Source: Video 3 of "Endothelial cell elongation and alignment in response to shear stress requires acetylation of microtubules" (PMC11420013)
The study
The authors culture human endothelial cells (aortic or umbilical vein), keep them static or expose them to laminar flow, and use drugs or gene inactivation to test what microtubule dynamics and microtubule acetylation do in the cells' response to flow.

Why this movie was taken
It belongs to a set of live recordings of cells transfected with EB3-GFP (green), used as a marker of microtubule growth and polarity. The set covers DMSO control, taxol, nocodazole, colchicine, tubacin (HDAC6 inhibitor), 5z-7-oxozeaenol (TAK1 inhibitor) and loss of HDAC6 or aTAT1, each static or after 48 h of flow. The file has no caption or treatment label, so which condition this is remains unsure. Single panel, spinning disk confocal, denoised. The methods give one image every 2 s for 2 min, which fits the 61 frames; no clock is printed. Scale bar 20 µm.

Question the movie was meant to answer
How does the EB3-GFP signal behave over time in this cell: where is it, does it move, and how?

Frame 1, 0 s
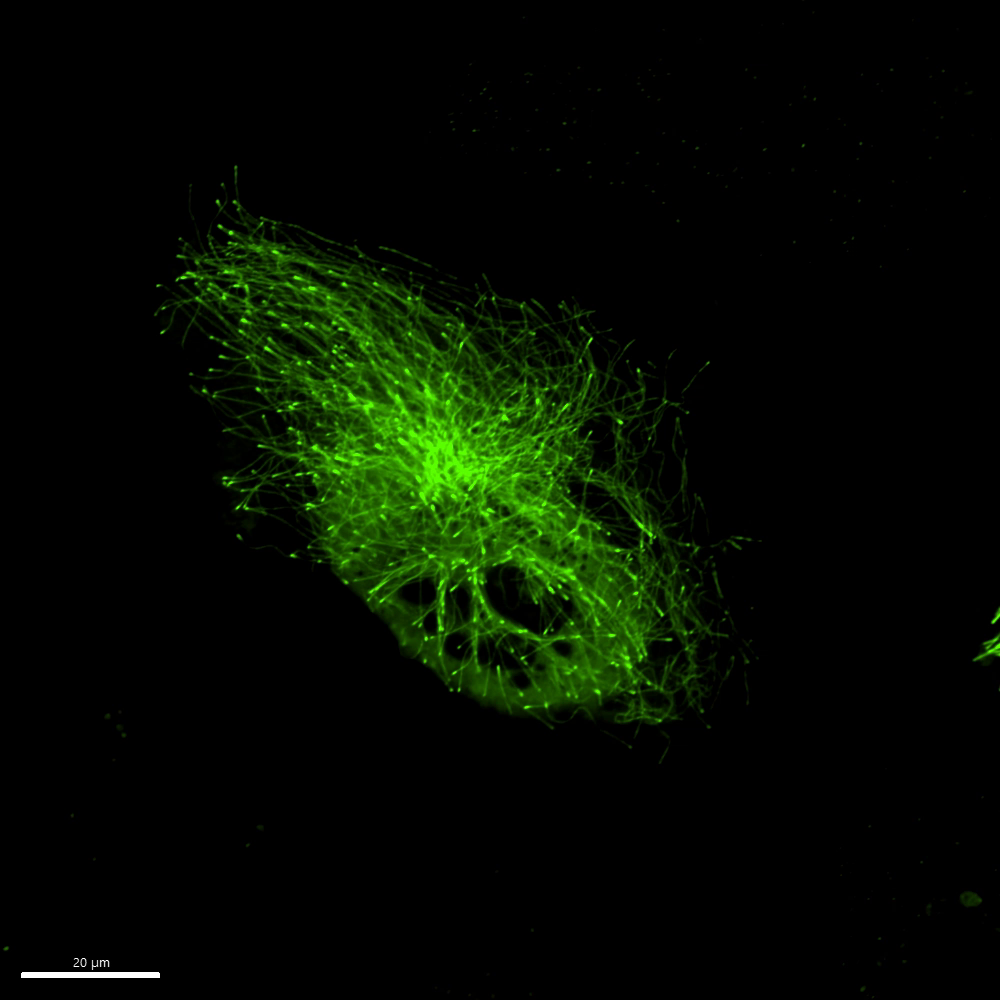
This endothelial cell has a dense microtubule array radiating from a bright focus near its middle, probably the centrosome and the Golgi around it, where many microtubules start and overlap. Microtubules are polar tubulin polymers: the plus end grows outward by adding GTP-tubulin, then may pause or shrink once that cap is lost. From other work, EB3 prefers the newly added, nucleotide-distinct lattice behind a growing tip and exchanges there in under a second (PMC6398475), so a moving comet reports growth, not a travelling protein particle.

EB3-GFP here marks bright tips about 1–2 µm long, mostly at the outer ends of filaments, which suggests many plus ends are growing toward the periphery. It also coats the shafts, probably because the cell expresses a lot of it, although a drug-altered lattice could contribute. Long, nearly parallel microtubules fill one extension, giving the array a polarity, while at the opposite end they squeeze through cytoplasmic strands between rounded, EB3-free spaces, possibly vacuoles.

In the authors' overview movie of these conditions this same cell appears as the aortic endothelial cell given nocodazole without flow. Nocodazole binds tubulin and hinders its assembly, so an array this extensive means the treatment did not dissolve the microtubules; the dose is not given here. The recording will test whether these tips advance, how fast and in which direction; one frame cannot show that.

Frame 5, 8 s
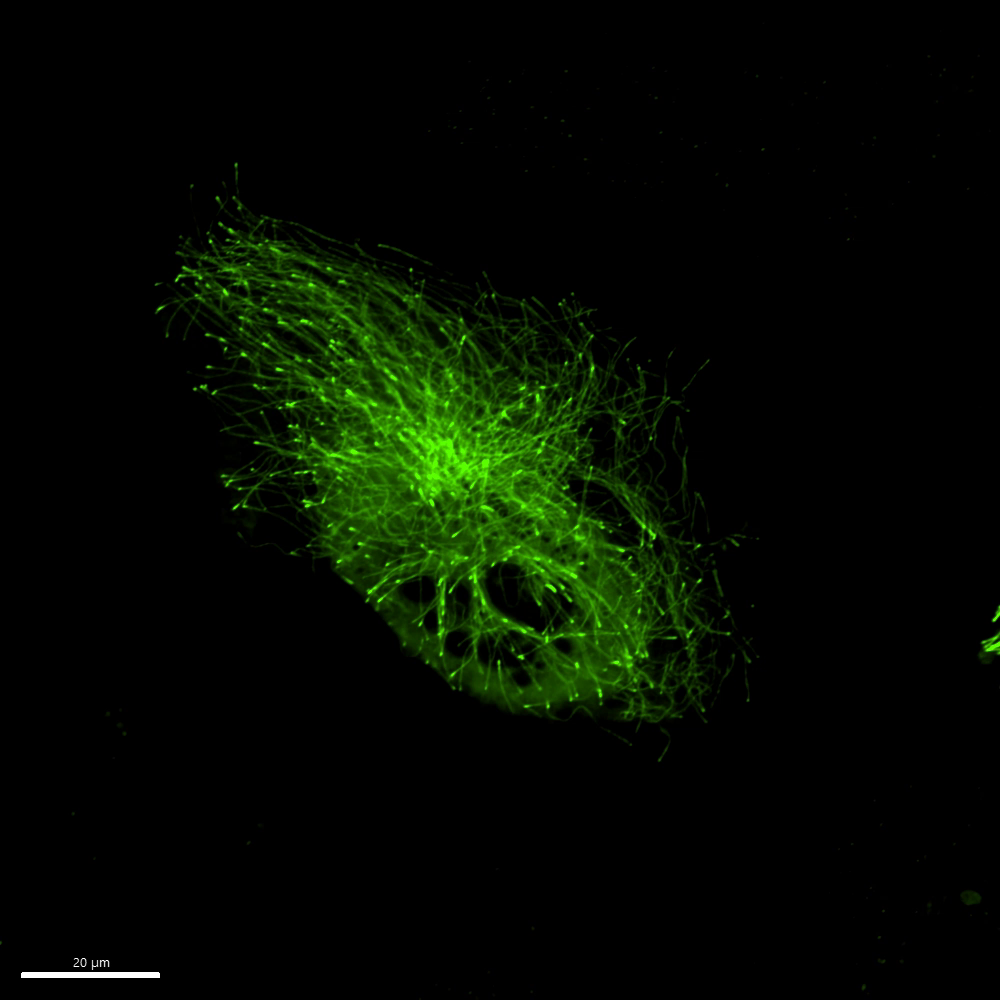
Most microtubule ends are holding their position rather than growing at a normal pace. At the tip of the long extension, along both flanks and beside the rounded spaces, EB3 caps can be matched to the same filament ends 8 s later, shifted by about 0.5 µm or less, much of it a drift shared by the whole field. From other work, EB comets in untreated endothelial cells cover roughly 1–3 µm in this time. The earlier idea that these bright tips mark many growing ends is therefore weakened: most are probably paused or growing very slowly, while EB3 still binds them.

Persistent caps could reflect high EB3-GFP levels, or a drug or lost enzyme that damps tubulin exchange at plus ends. Even a low dose of a depolymerizer can do this while sparing the array. Not every end is fixed: one isolated cap beyond the cell's flank fades steadily, perhaps losing its EB3-binding lattice, though a change of focus is possible.

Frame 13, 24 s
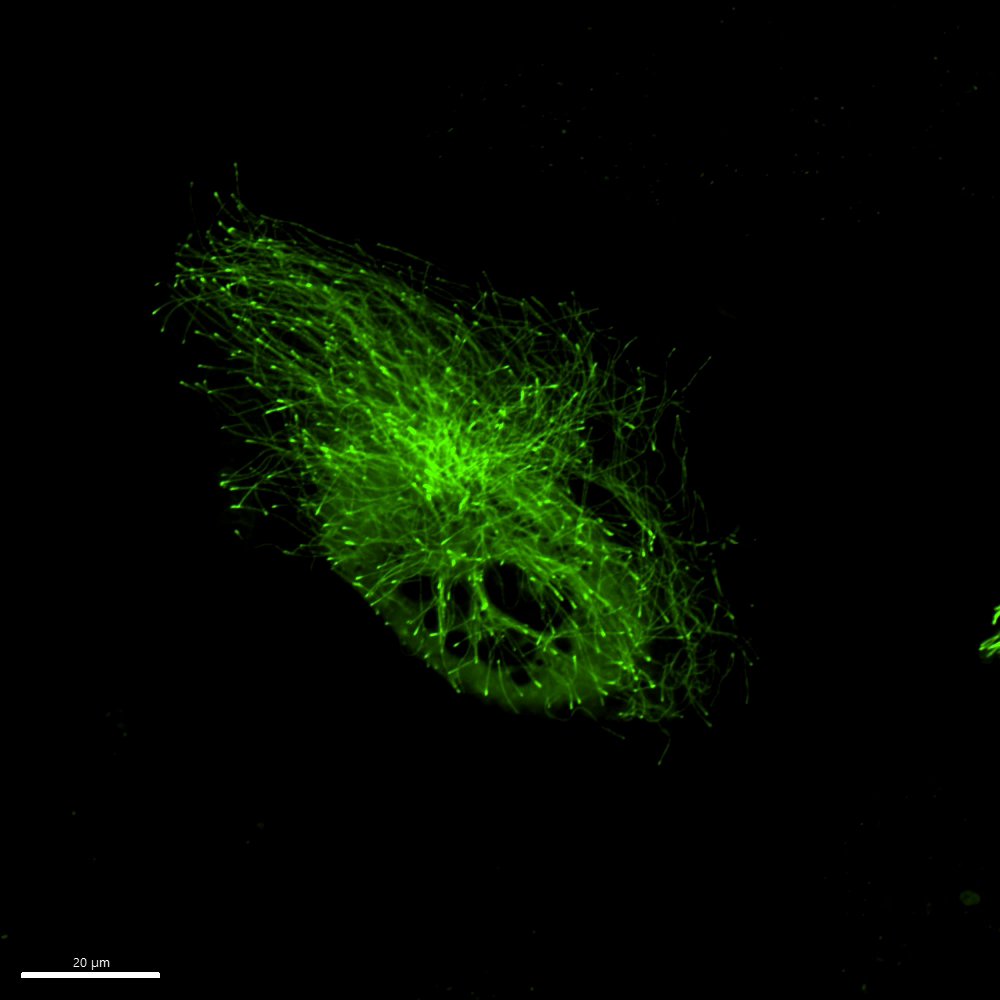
Some plus ends are growing outward, while others stay nearly fixed, so this cell's microtubules form a mixed population. Along the flank of the long extension, one EB3-capped filament advances away from the cell centre by roughly 2 µm in 16 s and a neighbour by about 1 µm, or about 0.06–0.15 µm/s. About half of the caps that can be followed outside the centre move less than 0.5 µm. For comparison, caps in the authors' untreated cells run at roughly 0.25–0.3 µm/s, and microtubules in untreated umbilical vein cells grow at about 0.19 µm/s (PMC3672205). Only an occasional end approaches that: one beside the rounded spaces gains about 3 µm (0.2 µm/s).

Shortening happens too. Beside the tip of the long extension, a thin curved microtubule whose cap had already dimmed draws back by about 2 µm, as expected when an end loses its stabilizing cap.

Around the central focus, crowding prevents matching of most caps. The array itself keeps its shape. Tubulin addition is slowed but not blocked, which fits nocodazole at a dose that damps plus-end assembly without dissolving the array. Peripheral ends may also pause because they meet the cell edge or are captured by cortical proteins.

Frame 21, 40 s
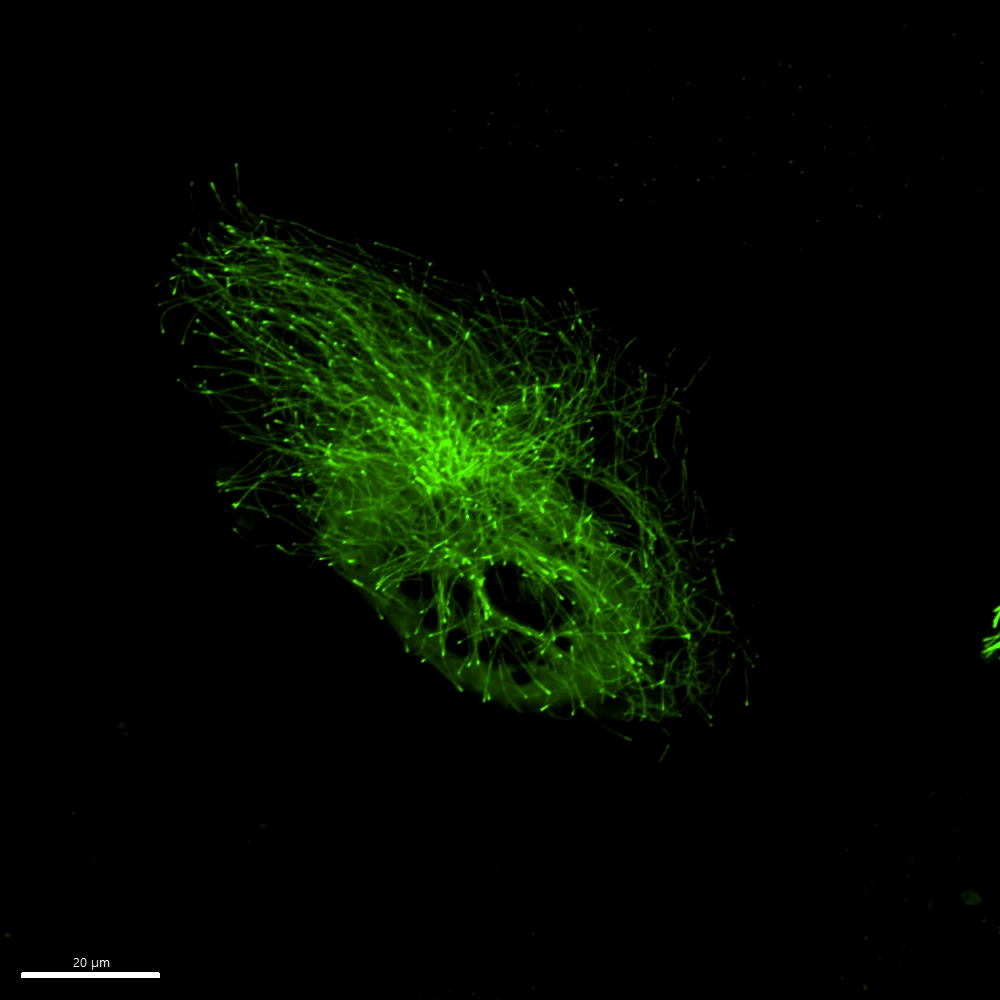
Plus ends keep adding tubulin slowly while the array they belong to stays in place. At the tip of the long extension, one EB3-capped end moves outward by about 1.3 µm in 16 s (roughly 0.08 µm/s), while its neighbour stays within a few tenths of a micrometre. Proximity to the cell edge therefore does not stop every end, and my explanation of pausing by contact or cortical capture cannot cover that whole region.

Beyond the rounded spaces, more EB3-capped ends now lie at or near the cell margin, probably because microtubules grew through the cytoplasmic strands, although crowding prevents reliable matching of each one. Loss goes on there as well: one capped filament at that margin dims and ends about 1 µm nearer the cell. Beside the extension tip another cap has largely disappeared; its microtubule may have lost its EB3-binding lattice or shortened, or left focus. Individual ends thus change state without visible collapse of the array. Slow, uneven growth with small losses is what partly inhibited tubulin assembly would produce, in keeping with the nocodazole label.

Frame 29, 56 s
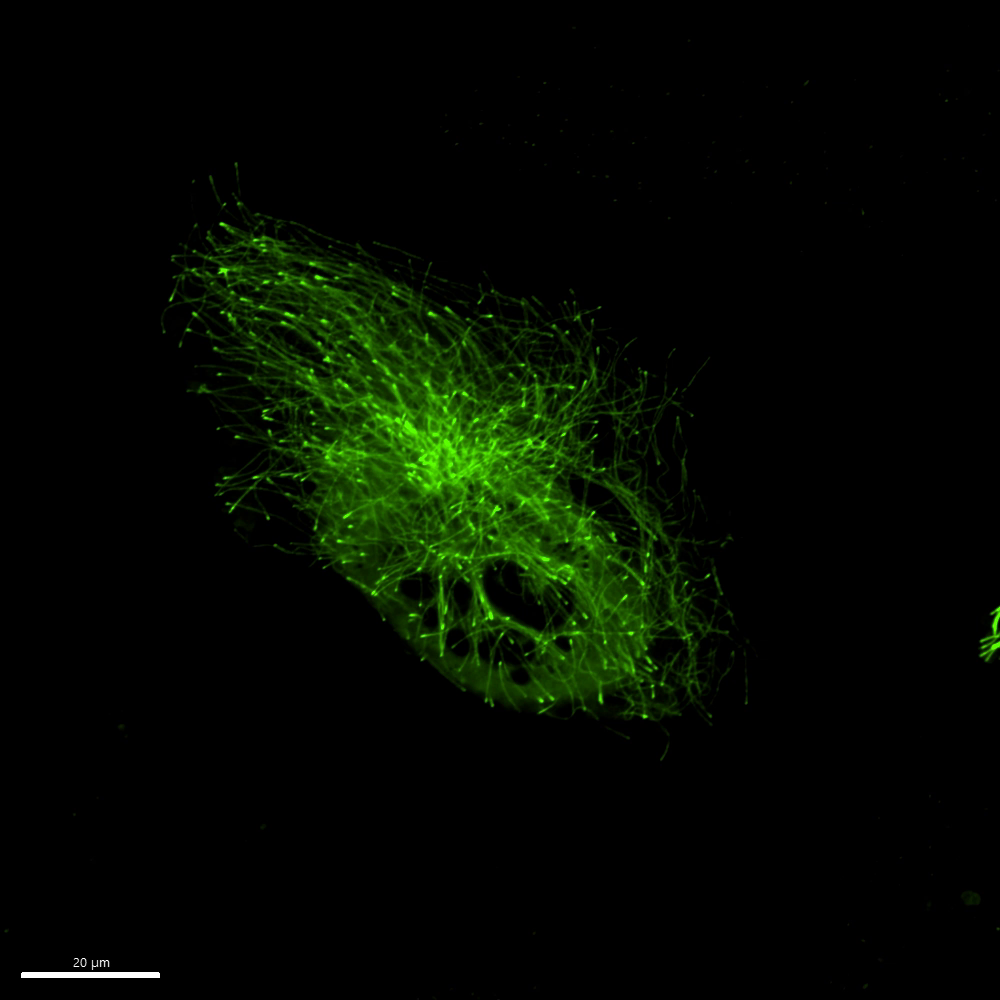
Growth, cap loss and shortening now occur side by side at the ends of a stable array. At the tip of the long extension, the EB3-capped plus end followed earlier advances about another 1.2 µm in 16 s (roughly 0.07 µm/s), so tubulin addition there is slow but sustained. Its cap dims as it goes, while the neighbour stays in place.

On the flank of the long extension, a thin microtubule without a bright cap disappears inward over about 6 s, losing at least 1.2 µm, so it probably switched to depolymerization. Along the margin beyond the rounded spaces, several caps seen at 40 s have faded, and others remain or appear nearby. On the opposite flank, an isolated microtubule keeps its end position but carries a weaker cap. Such an end probably stopped adding tubulin and its EB3-binding lattice matured, without shortening far enough to see. The whole cell has dimmed by roughly 15–20% since the start, centre included, so bleaching contributes to weaker caps but not to the complete loss of single ones beside unchanged neighbours; local focus changes remain possible.

Around the central focus, caps keep changing position among persistent shafts. Together this suggests slow growth, pauses and occasional quick loss: dynamic instability with its growth phase slowed.

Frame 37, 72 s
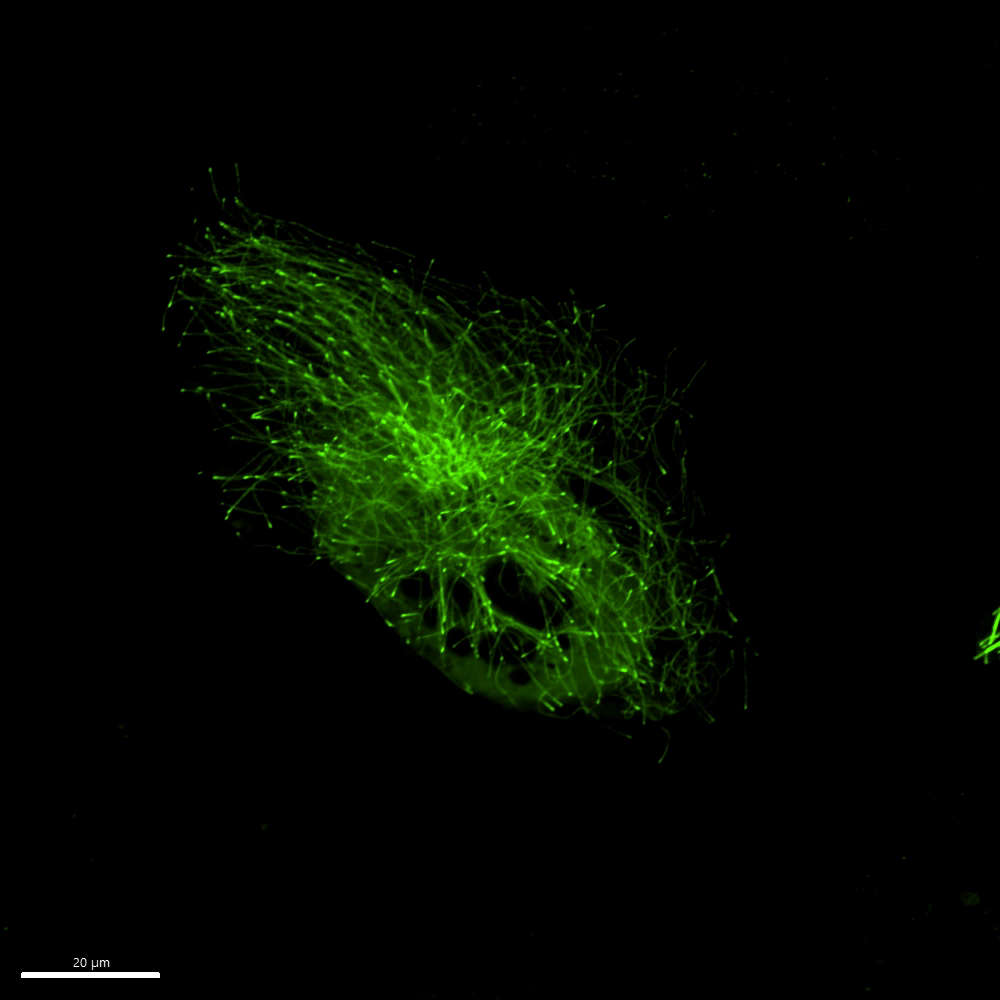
Microtubules now show the whole range from slow growth to outright depolymerization. Along the flank of the long extension nearest the central focus, several EB3-capped ends move outward by about 1 µm in 16 s (0.06–0.08 µm/s). At the extension's tip, one end gains a similar length while its neighbour stays put. At the far margin the clearest capped ends gain 1–2 µm. Beside the large rounded space, one end that had already begun a fast run advances about 3 µm (0.19 µm/s), close to the rate known for untreated cells, but such ends are rare.

At the margin beneath the rounded spaces, two neighbouring microtubules lose their caps near 60 s, then draw back together by at least 2 µm and are gone by 70 s. Cap loss followed by rapid shortening is the expected order when GTP-tubulin runs out at the tip.

The ends share one cytoplasm, so a uniformly low supply of usable tubulin explains this spread poorly. Local differences in cap state, regulatory proteins, drug binding at single ends or resistance at the cell edge probably contribute. Many caps inside the extension look weaker, through slower growth, bleaching or a focus change. The array and rounded spaces persist.

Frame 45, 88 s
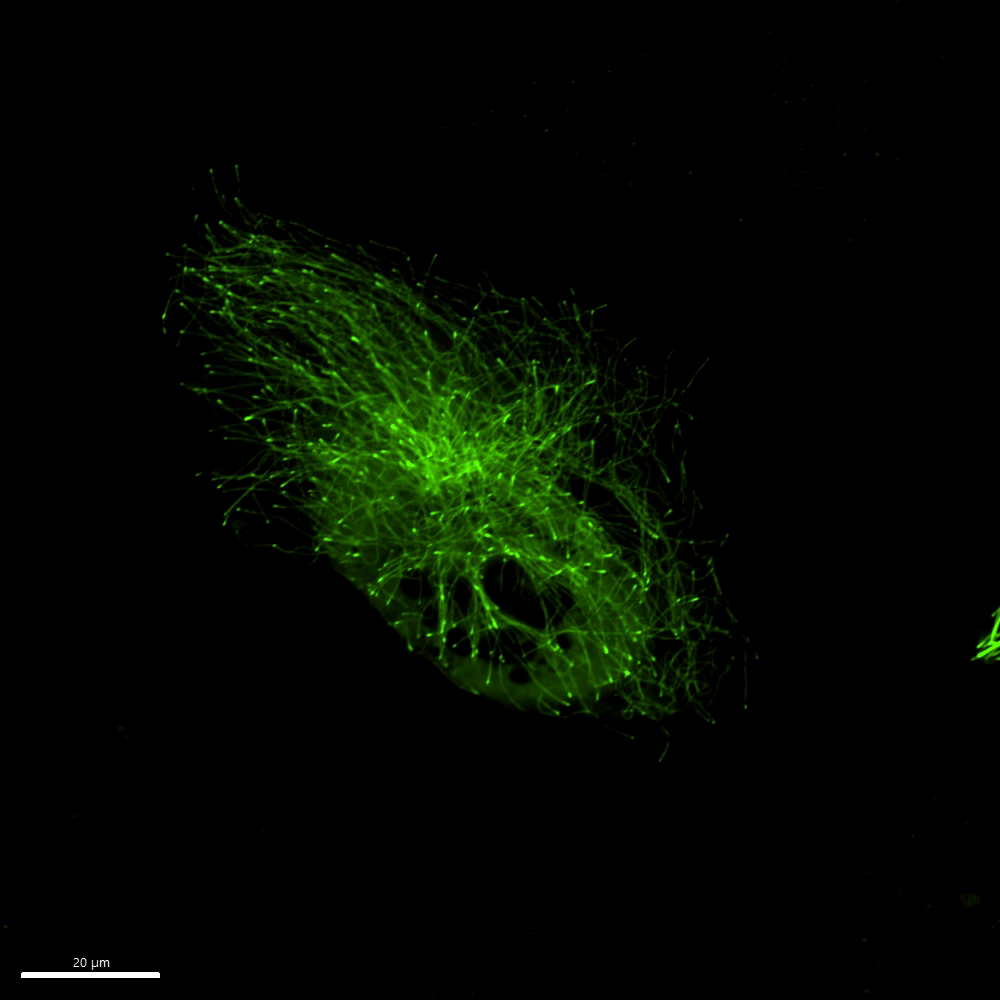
A microtubule on the near flank of the long extension depolymerizes and is then rescued, so full dynamic instability still operates in this cell. Its end had already lost most of its EB3; between about 74 and 80 s it draws back by roughly 2.2 µm, near 0.4 µm/s and several times faster than any growth around it. By 84 s a new EB3 cap forms on the shortened end, which has begun to grow outward again by 88 s.

Elsewhere on that flank, nearest the central focus, two EB3-capped ends gain about 1.1–1.4 µm in 16 s (0.07–0.09 µm/s), and one below the rounded spaces gains about 1 µm. By contrast, both outermost ends at the extension's tip stay within about 0.3 µm, so the one that had been advancing there has probably paused. At the far margin, one long filament keeps its end position while its cap nearly vanishes, as if growth stopped and the EB3-binding lattice matured, though it could have left focus.

Growth is thus slow, pauses are long, and loss is brief and fast. Nocodazole binds free tubulin and plus ends, which could slow addition while leaving shortening quick. Resistance at the cell edge may favour the pauses.

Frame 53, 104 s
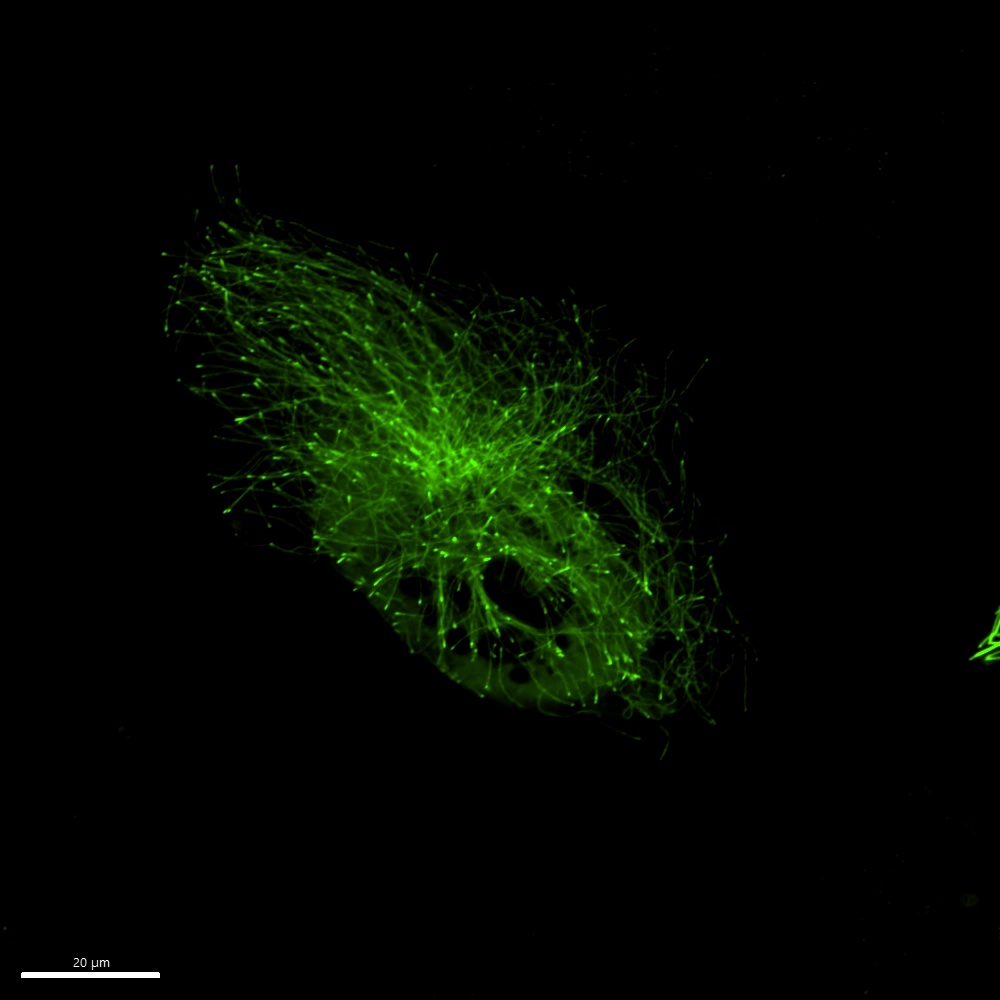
Plus ends along the near flank of the long extension keep growing slowly, and others shorten abruptly, so the array is being renewed end by end rather than running down. Two EB3-capped ends on that flank advance about 1.2–1.3 µm in 16 s (0.07–0.08 µm/s). The microtubule rescued there keeps its bright cap and gains a similar length. At the extension's tip one end creeps about 0.5 µm outward while its neighbour stays put.

Lower on the same flank, the outermost microtubule of a bundle loses its cap and within about 4 s, from 94 to 98 s, draws back past the capped end of its neighbour, so the bundle now ends about 1.7 µm closer to the cell centre. At the margin beneath the rounded spaces, another end also loses its cap near 98 s and shortens by about 2 µm. At the margin beyond those spaces, one cap fades while another filament gains about 0.9 µm.

Cap loss just before fast retreat supports depolymerization over a focus change. Growth and loss together leave the array's shape unchanged, as expected if assembly is slowed but enough ends are rescued.

